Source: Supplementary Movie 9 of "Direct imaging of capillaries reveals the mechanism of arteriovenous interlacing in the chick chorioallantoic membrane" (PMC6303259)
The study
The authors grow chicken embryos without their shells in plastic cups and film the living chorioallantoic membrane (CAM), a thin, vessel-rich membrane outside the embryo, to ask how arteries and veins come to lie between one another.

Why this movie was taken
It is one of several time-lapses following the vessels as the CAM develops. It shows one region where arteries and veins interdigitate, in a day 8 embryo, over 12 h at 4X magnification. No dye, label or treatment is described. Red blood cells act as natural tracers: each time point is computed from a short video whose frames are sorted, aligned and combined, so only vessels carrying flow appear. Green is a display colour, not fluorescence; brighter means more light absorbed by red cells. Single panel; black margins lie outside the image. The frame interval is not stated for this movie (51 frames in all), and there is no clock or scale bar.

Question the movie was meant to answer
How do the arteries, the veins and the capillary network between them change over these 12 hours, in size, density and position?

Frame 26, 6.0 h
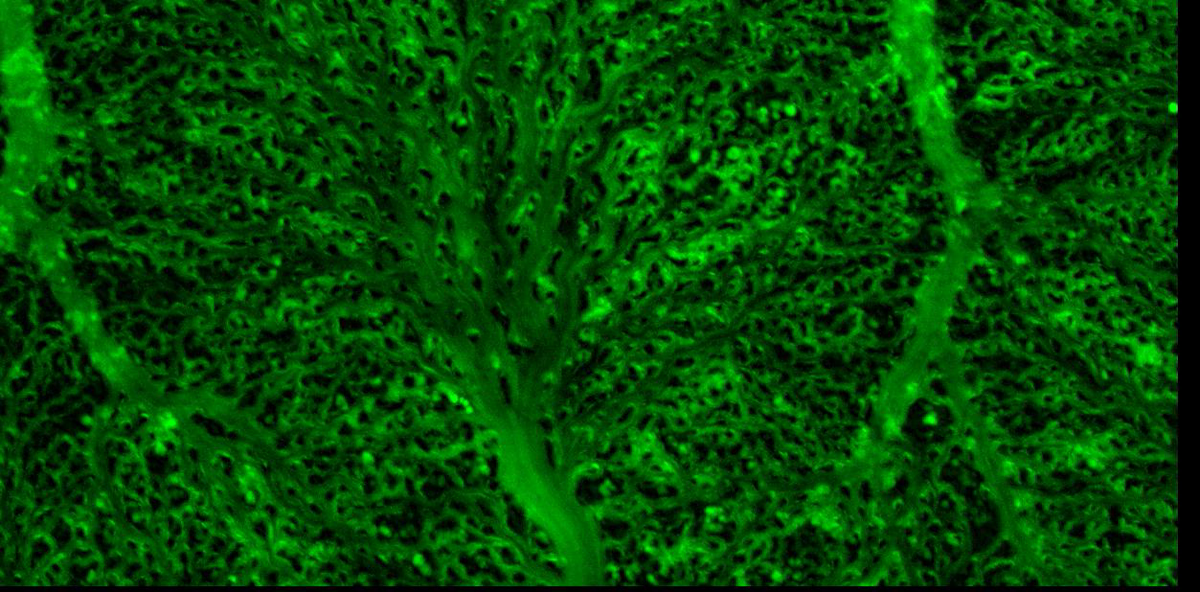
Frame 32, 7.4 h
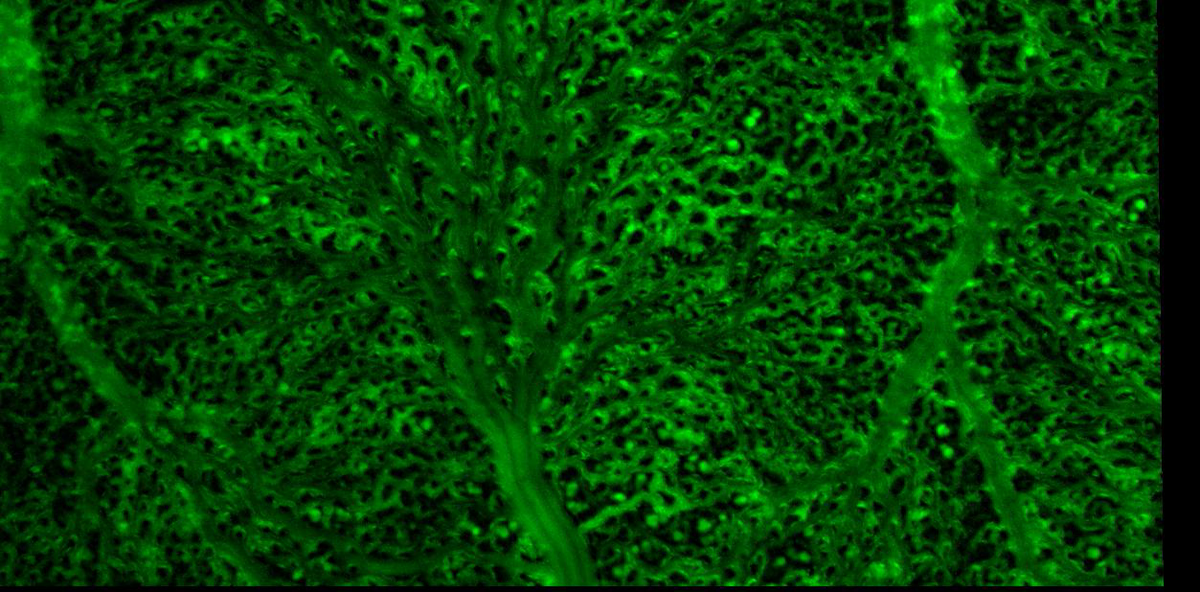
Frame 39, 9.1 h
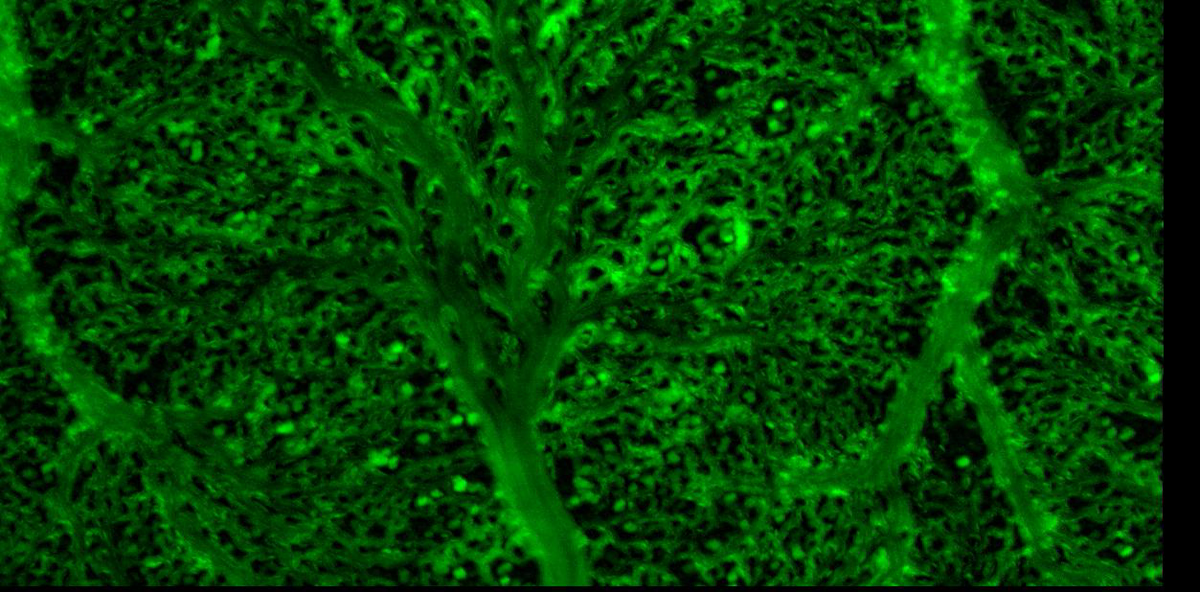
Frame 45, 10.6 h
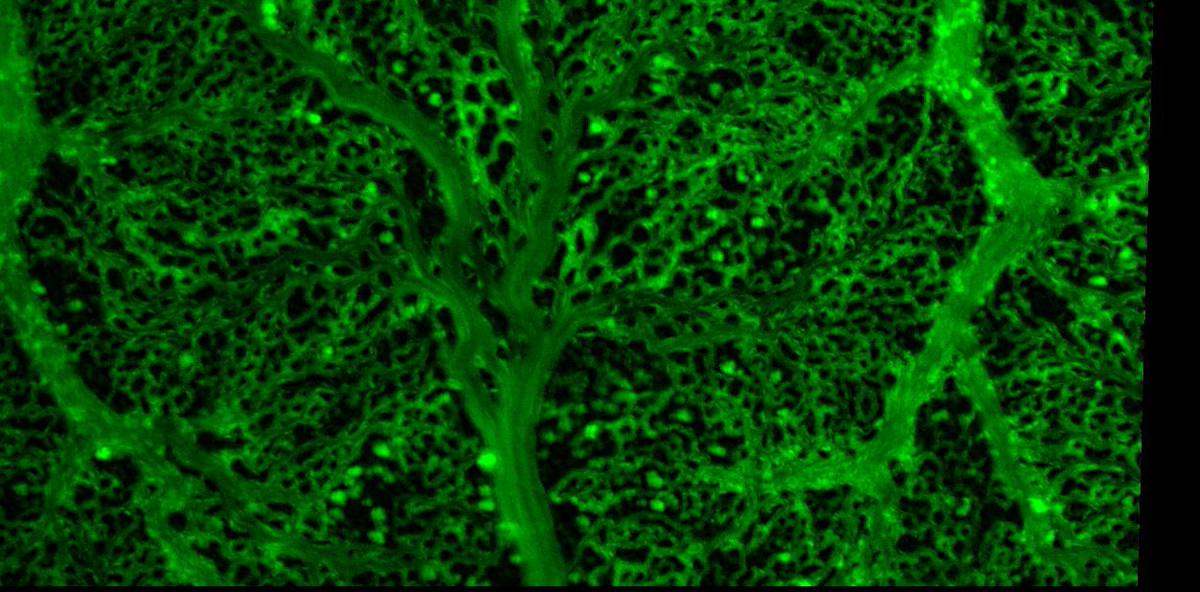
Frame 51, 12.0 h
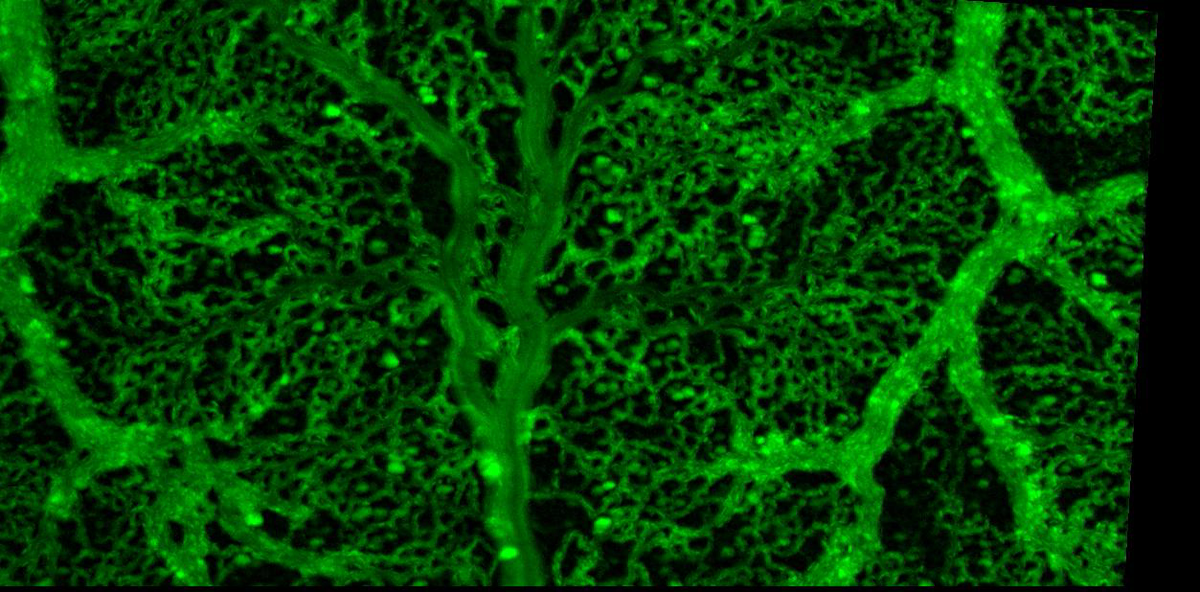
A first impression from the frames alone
A wedge beside the artery goes nearly black, then mesh returns within about an hour. Seen in the close-ups: this wedge darkens around 10.8 h, is almost empty at 11.3 h, and shows a dim capillary pattern again at 11.5 to 12.0 h. The neighbouring wedge above the bend stays dark. Inference: capillaries here were probably open but without moving red cells, because rebuilding a mesh so quickly is unlikely. The notes group tissue around the bend as likely disconnection; this part argues for reversible bypass, so neighbouring pockets may be at different stages.

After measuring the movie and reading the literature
Capillary patch beside artery flickers in and out
In one wedge beside one artery in a chick embryo membrane, part of the capillary mesh stopped showing moving blood cells for a single frame and then showed again, most simply because flow paused or was poorly captured in capillaries that were still there, although open tubes and a cause were not tested.

The movie draws capillaries only where red cells move, so the question is whether a wedge beside the right artery emptied and refilled, and what that means. The decisive tests, a plasma tracer, labelled vessel walls and the raw clips, are not available. What follows is one wedge in one embryo.

The dark patches are real, but the story differs from the one proposed. A strip at the wedge's apex had been losing its mesh since about frame 36 (63% lit, down to 25% by frame 40). It was almost black in one frame, 48 (6%), and returned only to its earlier sparse state, partly as dots. The core was lit at frame 48 (63%), dropped at frame 49 (34%), was lit at frame 50 (63%) and fell again at 51 (45%). So the core went dark just when the first reader saw mesh return. Large voids never exceeded 35% of the wedge. The artery edge and left mesh stayed sharp, so focus loss across the image is not the reason.

The reader's suggested test is mixed. Across the core dip, 6 of 12 tiles (48→50) and 9 of 12 (48→51) match better than 95% of mismatched places, about like undisturbed far-left mesh (8 and 5 of 16) but worse than adjacent left mesh (15 and 13 of 16). Several other core pairs are near chance, including 46→48 and 47→50 (1 of 12 each). This favours capillaries that persisted across frames 48 to 50, but does not tie frame 50 firmly to the mesh before frame 48. For the apex strip it decides nothing.

Dropouts are uncommon in any tile (34 of 5,336) but not special to this wedge: 19 fall in frame 44 across the field, and frame 49 also dips elsewhere. Movies 4, 6 and 1 contain look-alikes, none clean; the strongest dips in Movies 8 and 5 are poor frames and margins. Each image comes from a 15-20 s clip, and the authors warn that vessels without flow, and tissue that deforms, are not imaged. Brief flow loss (about 60%) or a poor local clip (about 28%) explains the dip without rebuilding.

What I read of the paper does not report this event. The nearest known result is intermittent flow with collapsing and reforming lumens in zebrafish pruning; less perfused CAM capillaries are known to regress beside growing vessels.

I conclude that one short, mostly ordinary dropout sits on a slow loss of mesh beside the artery. 'Reversible bypass' and 'different stages' remain untested.

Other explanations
1. Acquisition or processing dropout (fewer usable images, local motion, slight depth change). About 28%. For: f44 dips across the field, f49 also dips at four tiles elsewhere; Methods admit failure where tissue deforms during acquisition; top Movie 8 hits are poor frames. Fine-scale contrast in the core is lowest in f49 (13.0 against 13.8-17.0 in f43-51), which local blur or flow loss would both give. Against: adjacent artery edge and left mesh stay sharp. Not separable without raw clips.
2. Collapse and reopening of thin capillaries during pruning. About 8%. For: intermittent flow with lumen collapse is known in zebrafish. Untested here: no walls are visible.
3. Regression and new mesh. About 4%. Against: f48-f50 core match. For: earlier pairs match poorly. Not excluded for the apex strip.
4. Global focus or display change: rejected for the core by a check.

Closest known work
Nearest: PMC4401649 (opened, passages): zebrafish vessels in pruning or fusion pass through a state with unsteady, intermittent flow while the lumen collapses and reforms. Same kind of event, with walls labelled; single vessels, not a CAM patch.
PMC8669669 (opened, passages): chick CAM imaged by red-cell motion; less perfused capillary segments regress beside preferential paths, and a mesh is partly re-established above a new vessel. Same tissue; the passages read do not describe loss and return between frames.
PMC3419171 (opened, passages): variable, bidirectional flow before an irreversible drop and pruning in zebrafish midbrain.
PMC3795766 (opened, passages): flow loss precedes regression; loss of perfusion alone was not sufficient for pruning.
PMC6303259 (source, opened): flow-only imaging and low-perfusion zones, no loss and return.
Left as new: only one one-frame dropout in one patch of CAM mesh.

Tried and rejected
Global focus loss (artery edge and left mesh stay sharp). One-pocket single episode (parts are out of phase). Whole wedge empty (35% at most). Void persistence from artery-only registration: 27-53% of voids elsewhere lose over half their area within two frames, which would make turnover ordinary, but residual drift far from the artery inflates it, so locally registered tiles were used. A square tile dilutes the core dip, so the drawn outline with 4-px jitter was used; this outline was drawn after seeing the dip, which favours it. The tile detector did find a visible case, the field-wide dip at f44 (19 tiles).

